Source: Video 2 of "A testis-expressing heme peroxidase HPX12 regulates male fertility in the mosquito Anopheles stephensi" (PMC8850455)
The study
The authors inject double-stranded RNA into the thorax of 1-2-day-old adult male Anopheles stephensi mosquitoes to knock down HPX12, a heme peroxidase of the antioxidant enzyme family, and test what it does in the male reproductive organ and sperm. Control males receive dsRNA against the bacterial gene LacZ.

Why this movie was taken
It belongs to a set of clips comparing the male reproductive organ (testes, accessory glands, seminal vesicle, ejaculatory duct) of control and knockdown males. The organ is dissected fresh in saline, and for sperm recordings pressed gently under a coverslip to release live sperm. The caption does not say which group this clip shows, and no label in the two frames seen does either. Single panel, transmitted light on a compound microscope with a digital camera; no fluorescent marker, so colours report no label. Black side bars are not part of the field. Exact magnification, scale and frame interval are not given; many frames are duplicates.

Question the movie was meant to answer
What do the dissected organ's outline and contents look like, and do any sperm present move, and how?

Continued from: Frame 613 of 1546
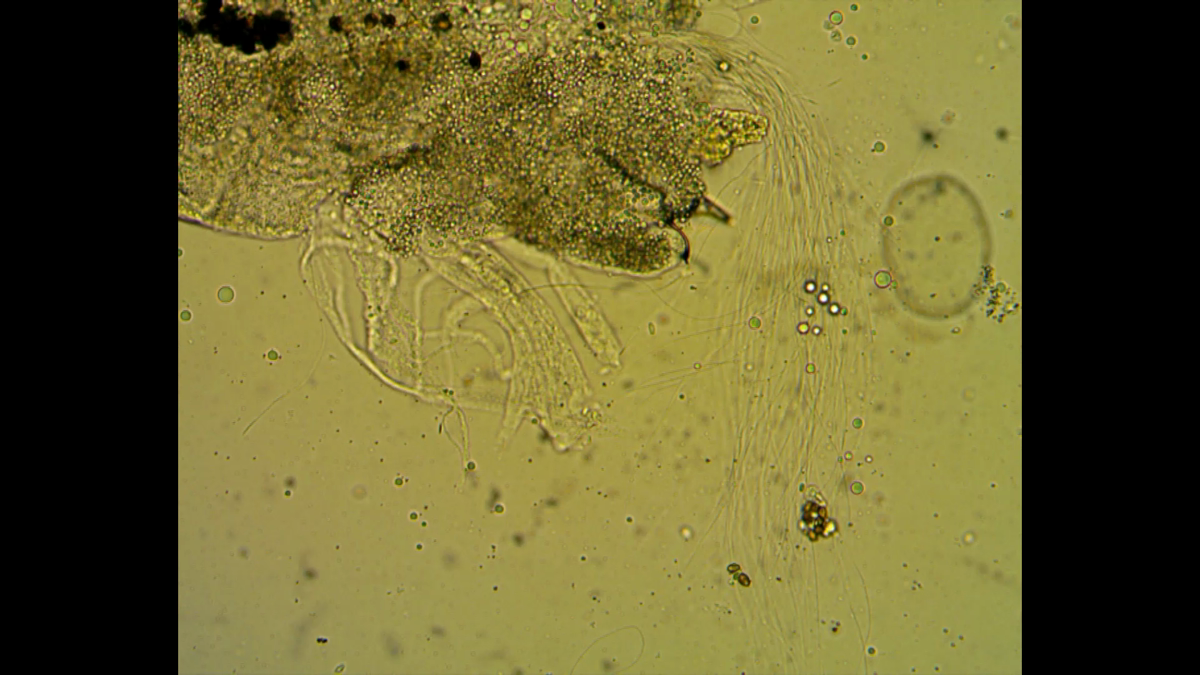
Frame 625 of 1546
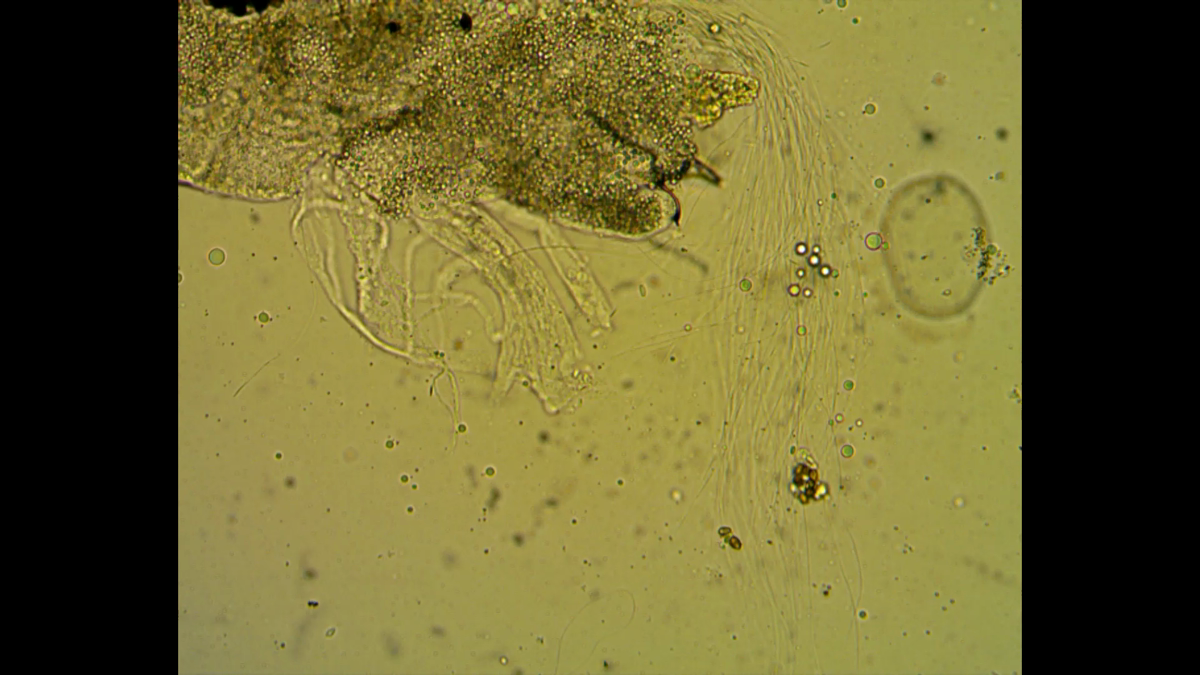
The tract and its released sperm behave as one passive preparation, at rest, then carried quickly under the lens and still intact at the new position. Torn wall, granular contents, sheaf, bright droplet cluster and saline droplets share almost the same displacement, so the muscle is not contracting and nothing is being expelled.

The move brings in more of the open loop's filament. The part seen before keeps its curve, as do the lone filament and the one crossing the torn strips. With few neighbours to restrain them, these presumed sperm show no new bend or advance, adding modestly to the case against vigorous swimming; blur could still hide rapid, small waves.

The dark rod uncovered near the rounded tissue tip is not emerging sperm: its exposed end stays put as the tissue moves away, so it probably lies in the optical path, as do several blurred dark spots.

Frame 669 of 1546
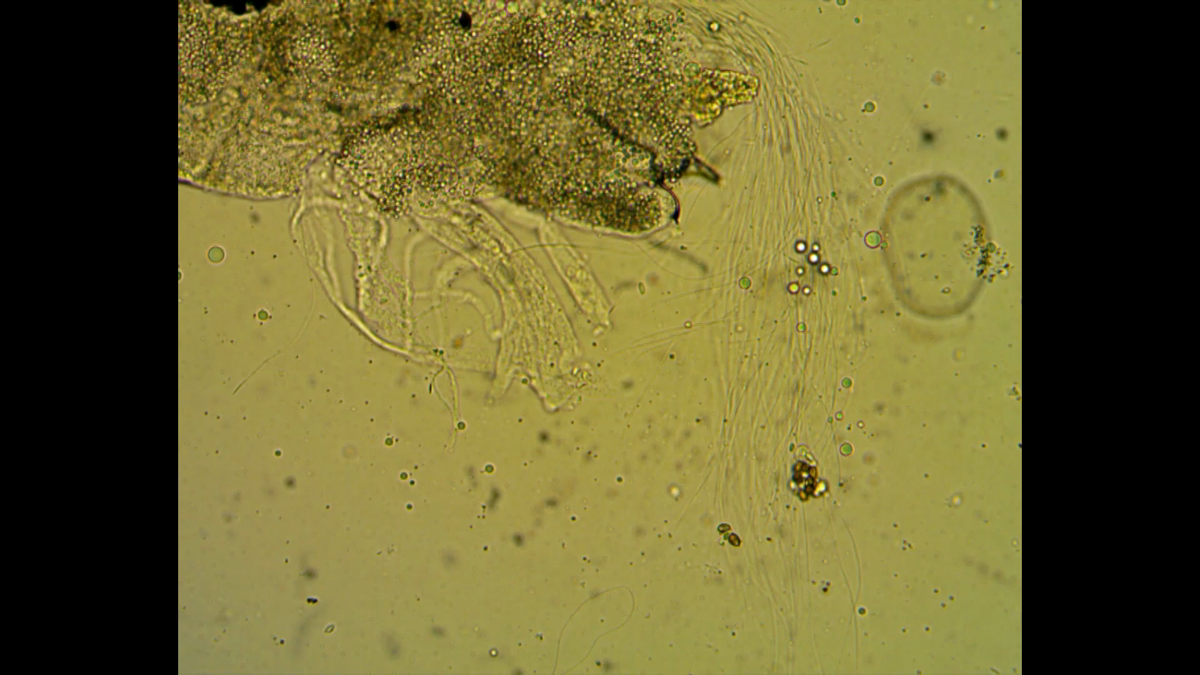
The tract and its released sperm stay passive with the preparation now almost at rest. The torn wall and packed granules remain in register apart from a very slight shared shift, so there is no muscle contraction or fresh emptying.

The long open loop is seen more completely, its far limb bending back toward the near one. The part visible before keeps nearly the same curve, so this is probably added contrast from focus, not coiling. The filament crossing the torn strips also holds its course. If these are single sperm, neither shows a bend that travels nor any advance.

One small droplet in open saline near the loop creeps by roughly its own width while most neighbours follow the shared shift. It lies well away from the sheaf, so such local drift can occur without crowded tails pushing. That weakens the earlier suggestion that small droplet displacements beside the sheaf reflect beating, though a faint touch from the loop itself cannot be excluded.

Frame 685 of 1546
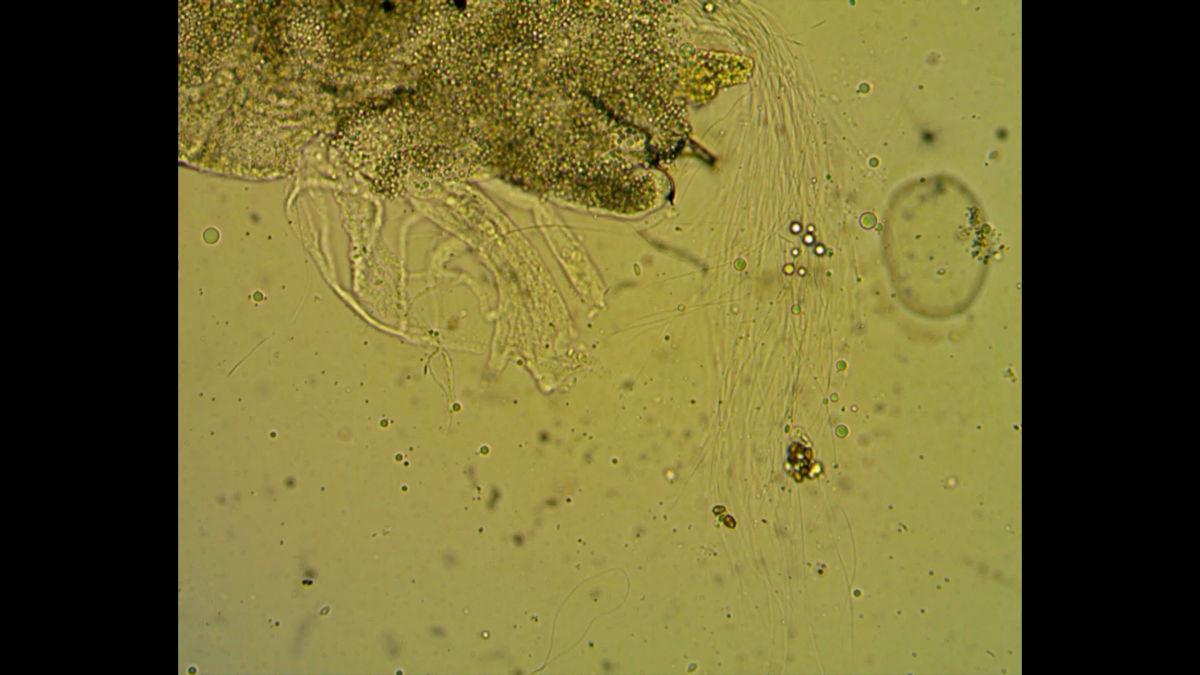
The tract and its released sperm stay passive while the preparation, at rest at first, is moved under the lens in one gathering sweep. Torn wall, granular contents, sheaf, bright droplet cluster and saline droplets share almost the same displacement, so there is no muscle contraction or fresh expulsion. The debris beside the large oval outline travels with them while the oval stays put, so that debris lies in the preparation and does not belong to the oval.

The move exposes more of the open loop, whose limbs converge to a small gap at the edge of the view, making a narrow teardrop. The part already visible keeps its curve, so the filament was lying folded back and was not coiling now. That would fit one long sperm doubled on itself, though two overlapping filaments could look alike. The filament crossing the torn strips also holds its course. None shows a travelling bend or an advance.

The small saline droplet near the loop again drifts slightly beyond the shared movement, consistent with slow local drift.

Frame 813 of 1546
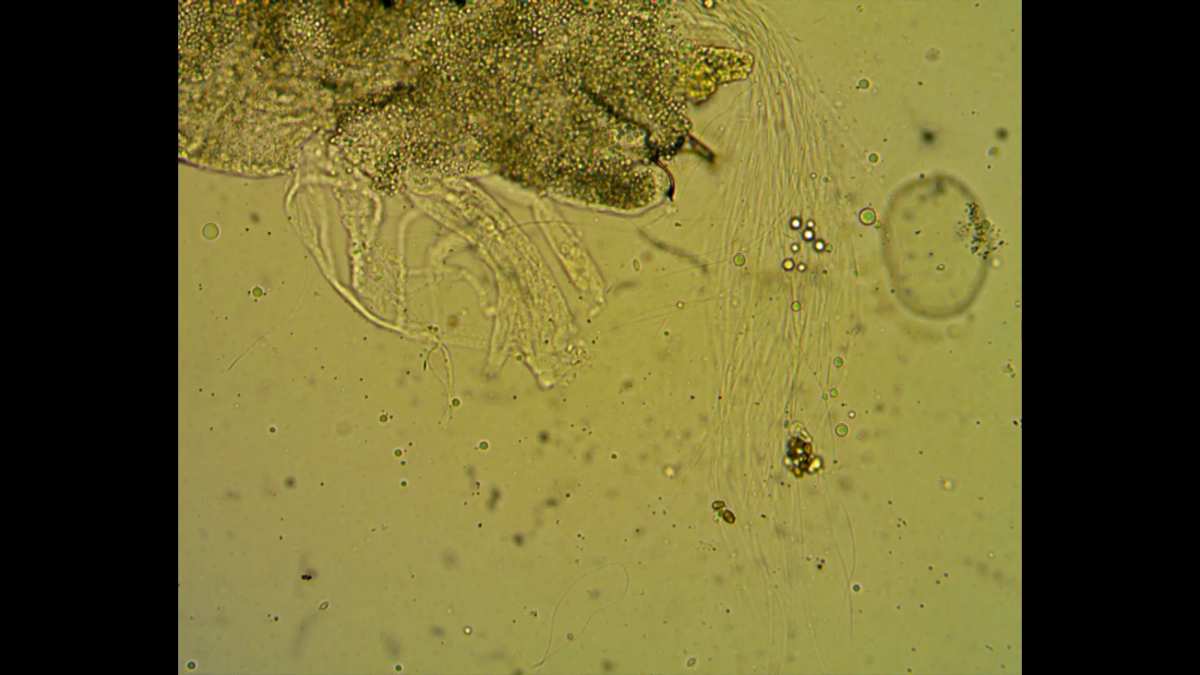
The tract and its released sperm stay passive over this longer stretch. Once an initial short move ends, torn wall, packed granules and sheaf share only a slight, slow shift, so the muscle is not contracting and no more contents are leaving.

The best test of a single filament comes from the teardrop loop, whose limbs now meet. A small saline droplet lying just outside the loop creeps about three of its own widths toward it, meets the outer limb around frames 727-763 and passes across it into the loop. The limb is neither pushed aside nor flexes in response, and the loop holds its course to within about a pixel throughout. If this is a sperm, it has neither swum, coiled nor visibly beaten; it may be stuck to the glass, or lie just above or below the droplet.

The filament crossing the torn strips also keeps its curve. Most droplets are probably stuck to glass or filaments, while a few free ones, including small ones at the sheaf's outer edge, record a weak current or settling. No beating is needed to move them. Vigorous motility looks less likely still, but rapid, small waves could escape this sampling.

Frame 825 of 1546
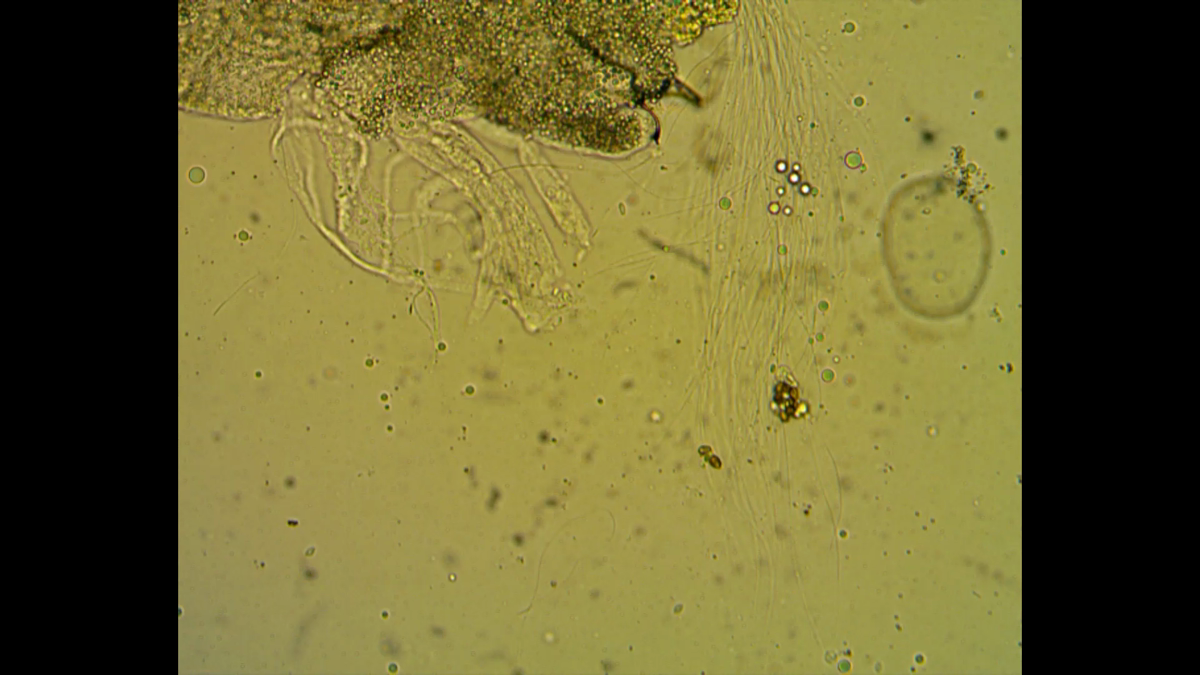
The tract and its released sperm remain passive, carried quickly under the lens from one position to another. Torn wall, granular contents, sheaf, bright droplet cluster and saline droplets share nearly the same displacement. The slightly smaller shift far from the organ affects stuck specks and open-saline droplets too, so it does not indicate sheaf stretching, muscle contraction or expulsion.

Focus changed with the move. The filament crossing the torn strips can now be traced past the rounded tissue tip toward the sheaf, where other fine filaments also appear. These presumed sperm probably lay there already, so the released sperm are not confined to the main sheaf. The teardrop loop fades along parts of its course, but its visible limbs keep their curves, so this is lost contrast and not uncoiling or breakdown. A loose filament at the sheaf's free edge also holds its curve.

No tail shows a travelling bend or independent advance, but only one distinct image follows the move here, so this interval adds nothing against small, rapid beating.

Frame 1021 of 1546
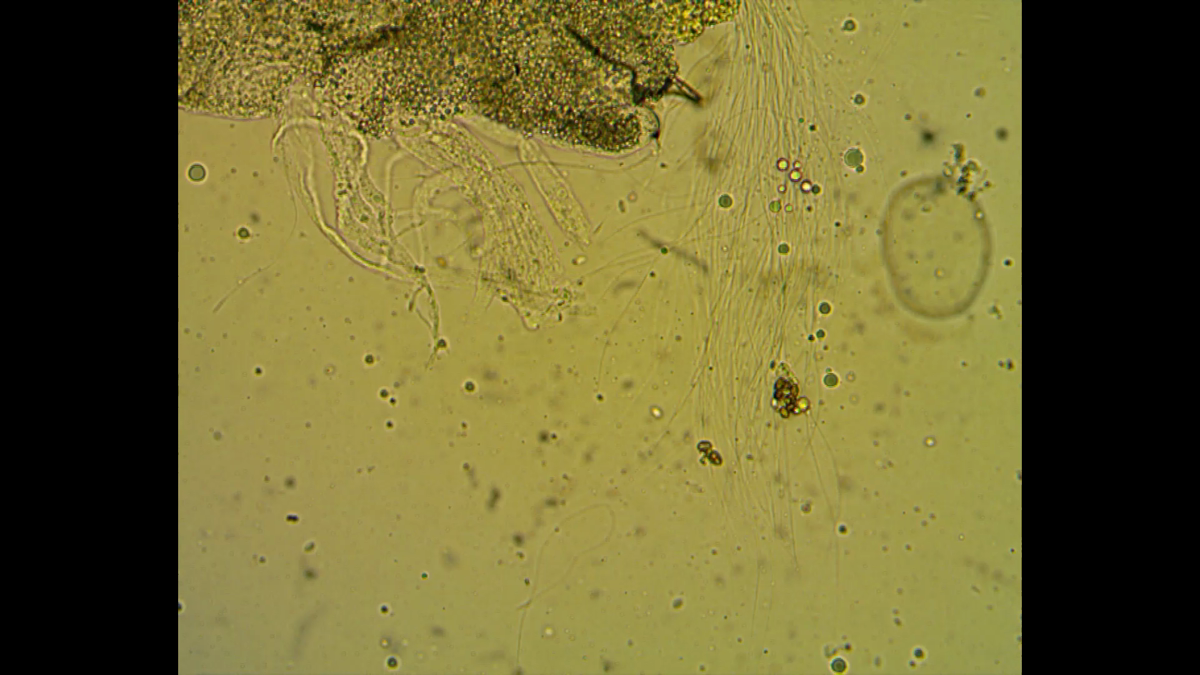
The tract and its released sperm remain passive through a long stretch at one position, while focus sweeps through the preparation and partly returns. Granules and droplets reverse contrast together, so this is not secretion or change in their contents. The torn wall ends in register, with no contraction or fresh emptying.

The faded loop reappears with its earlier curve, confirming that it had not uncoiled or broken. The small droplet lying within it drifts on, crosses the opposite limb around frame 960 and ends outside, and the filament again keeps its course, so neither limb beats strongly enough to deflect it. One filament now continues well past the point where the limbs meet, favouring a crossed, folded thread over a closed ring, though two overlapping sperm remain possible. Other long filaments emerge between the torn strips and sheaf, probably already lying at different depths. The dark spur at the rounded tissue tip shows paired dark edges around a pale centre, fitting a hollow tube such as a torn trachea, though a cuticle fragment is possible.

Droplets at the sheaf's outer edge drift slowly, mostly away from the organ. No tail shows a travelling bend or advance, so sustained swimming looks unlikely, but rapid, small waves are not excluded.

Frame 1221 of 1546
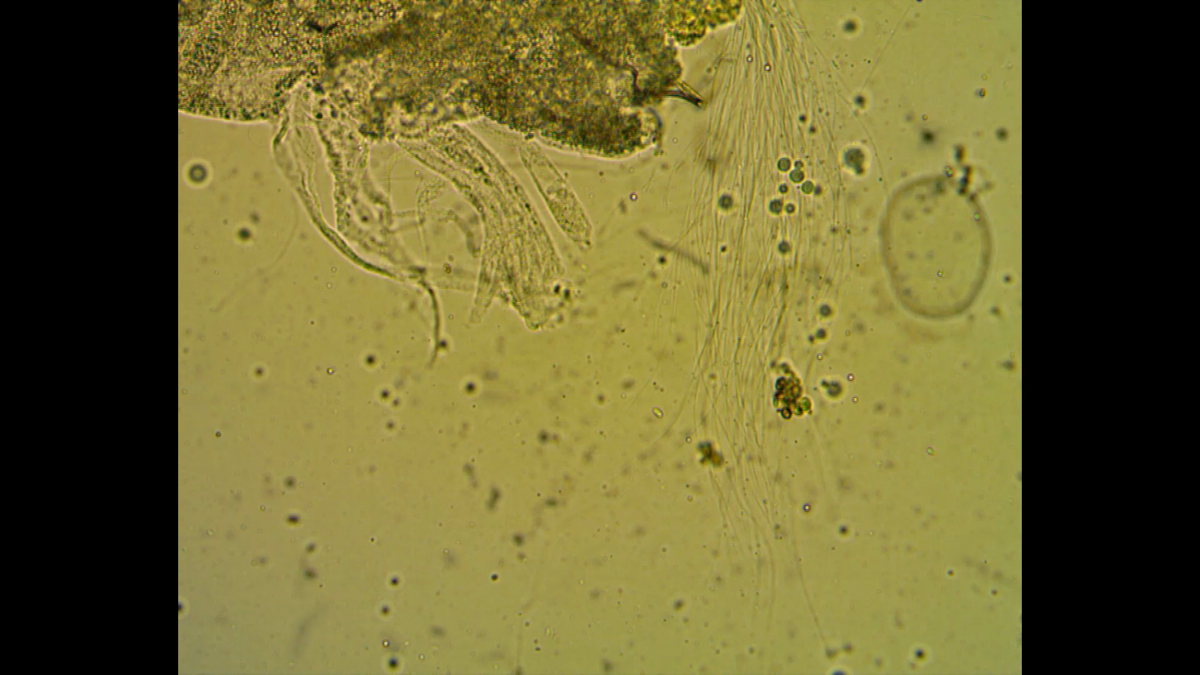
The tract and its released sperm stay passive. Focus first passes to another depth, then holds for the rest of the interval. While it holds, strips and sheaf keep their outlines and no presumed sperm shows a travelling bend or an advance. The granular tissue creeps toward the torn strips by a fraction of a granule's width, slowly and in one direction, which suggests settling or spreading under the coverslip and not muscle contraction.

The new plane shows how the tissue is layered. The sheaf sharpens near its origin while the folded loop, lone filament and crossing filament almost vanish, so these outlying sperm lie at a different depth and have not dissolved or swum off. The largest torn strip now resolves into lengthwise strands with small dark granules. That favours torn muscle fibres, though no cross-banding is resolved and duct wall remains possible.

Many small free droplets drift together, away from the organ along the sheaf's outer edge and across it toward the saline beyond the torn strips, some by two to three of their own widths; larger ones mostly stay put. A weak current under the coverslip carries them past filaments that do not move. That adds to the case against sustained swimming, but rapid, small beating remains possible.

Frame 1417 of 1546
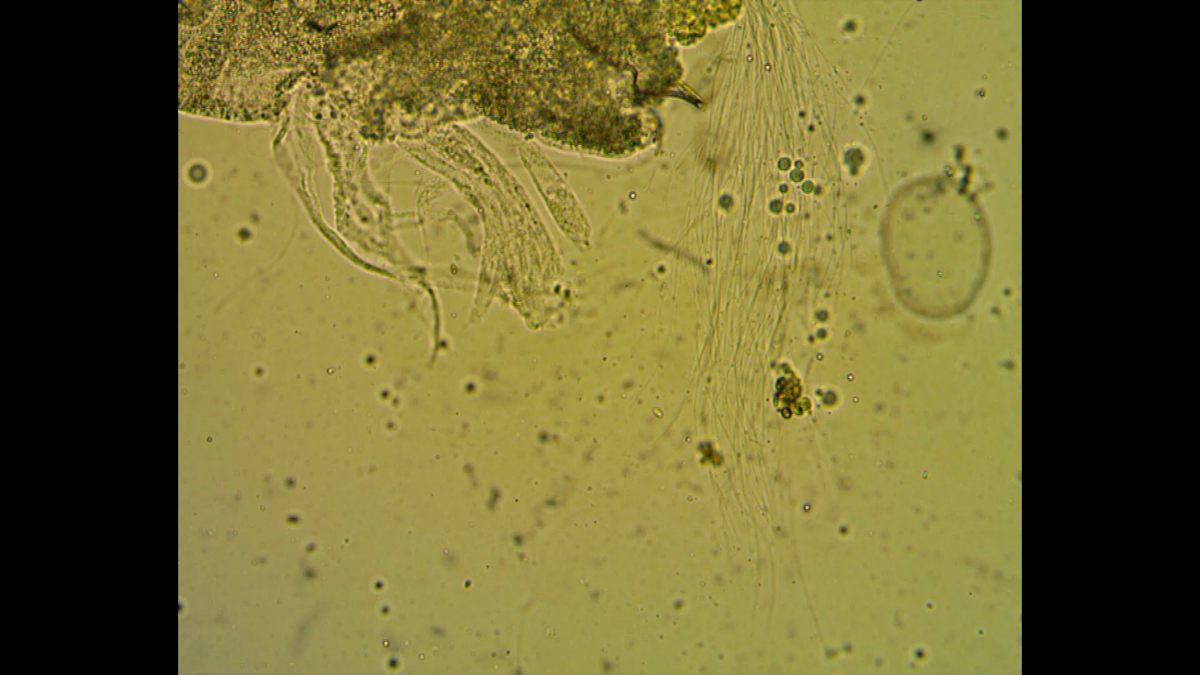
The tract and its released sperm stay passive through another long view at one focus and position, while free droplets drift slowly past them. Strips and filaments keep their outlines, so there is no fresh emptying and no tail with a travelling bend or an advance. The tissue continues to creep toward the strips by a fraction of a granule's width; the motion is slow, one-way and without rhythm, so it suggests spreading under the coverslip and not contraction.

A small droplet lying over or under the sheaf creeps steadily across the filaments by two or more of its own widths. Small droplets in the open saline beyond the torn strips go the same general way, the farthest by several of their widths. Droplets at the sheaf's opposite edge move mainly away from the organ, and many others, probably stuck, do not move. This shared drift points to a weak current under the coverslip, perhaps from evaporation or settling, and further weakens the early idea that beating tails nudge droplets. The crossing droplet shows no obvious jostling, which argues against vigorous beating nearby, though it may lie at another depth; small, rapid waves remain possible.

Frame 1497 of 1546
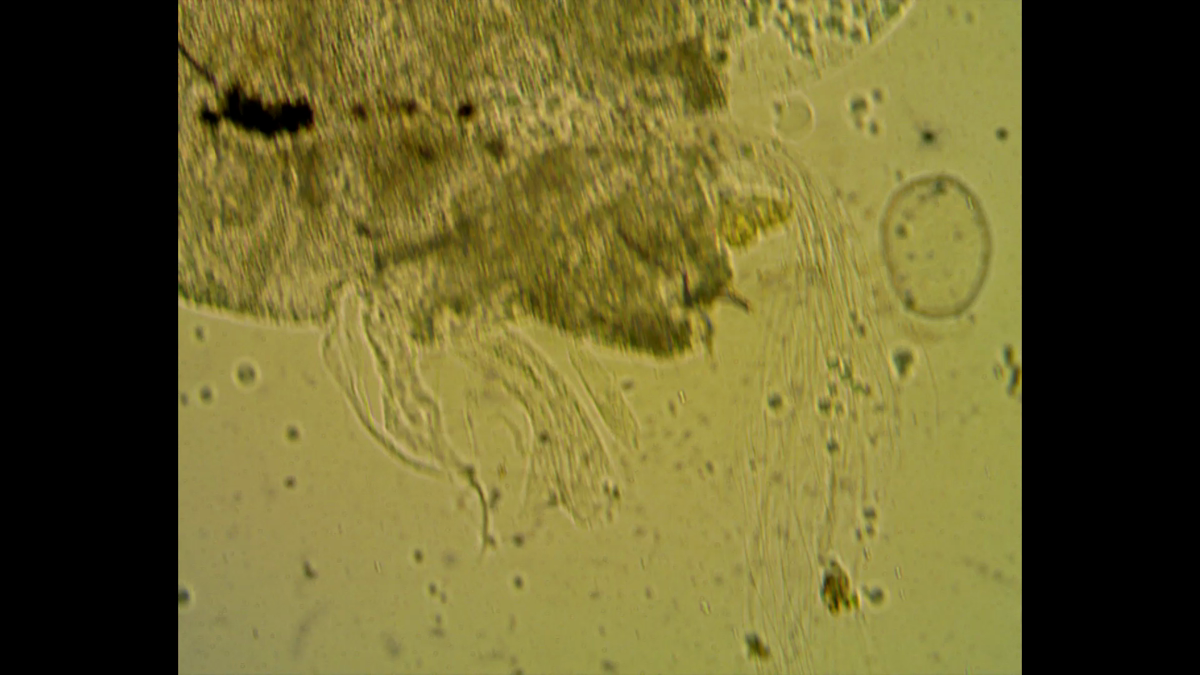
The tract and its released sperm remain passive: at rest at first, then carried rapidly under the lens, and still intact and moving at the end. Torn wall, strips, droplet cluster, granular clump and saline droplets share nearly the same displacement, so there is no sign of muscle contraction or fresh emptying. The streaking of the tissue granules is motion blur, not reorganised contents.

The move brings back the upper part of the sheaf. The presumed sperm arch around the small yellow-brown granular lobe from the torn margin near the droplet-filled lobe, then straighten and splay. Their near ends are probably still caught in the broken testis or seminal vesicle, which would help keep the bundle aligned and could stop tails swimming away even if some were alive. Absence of escape is therefore weaker evidence against viability than absence of bending.

No travelling bend appeared during the sharp, resting stretch. Once the preparation moves, blur prevents any test of small, rapid beating.

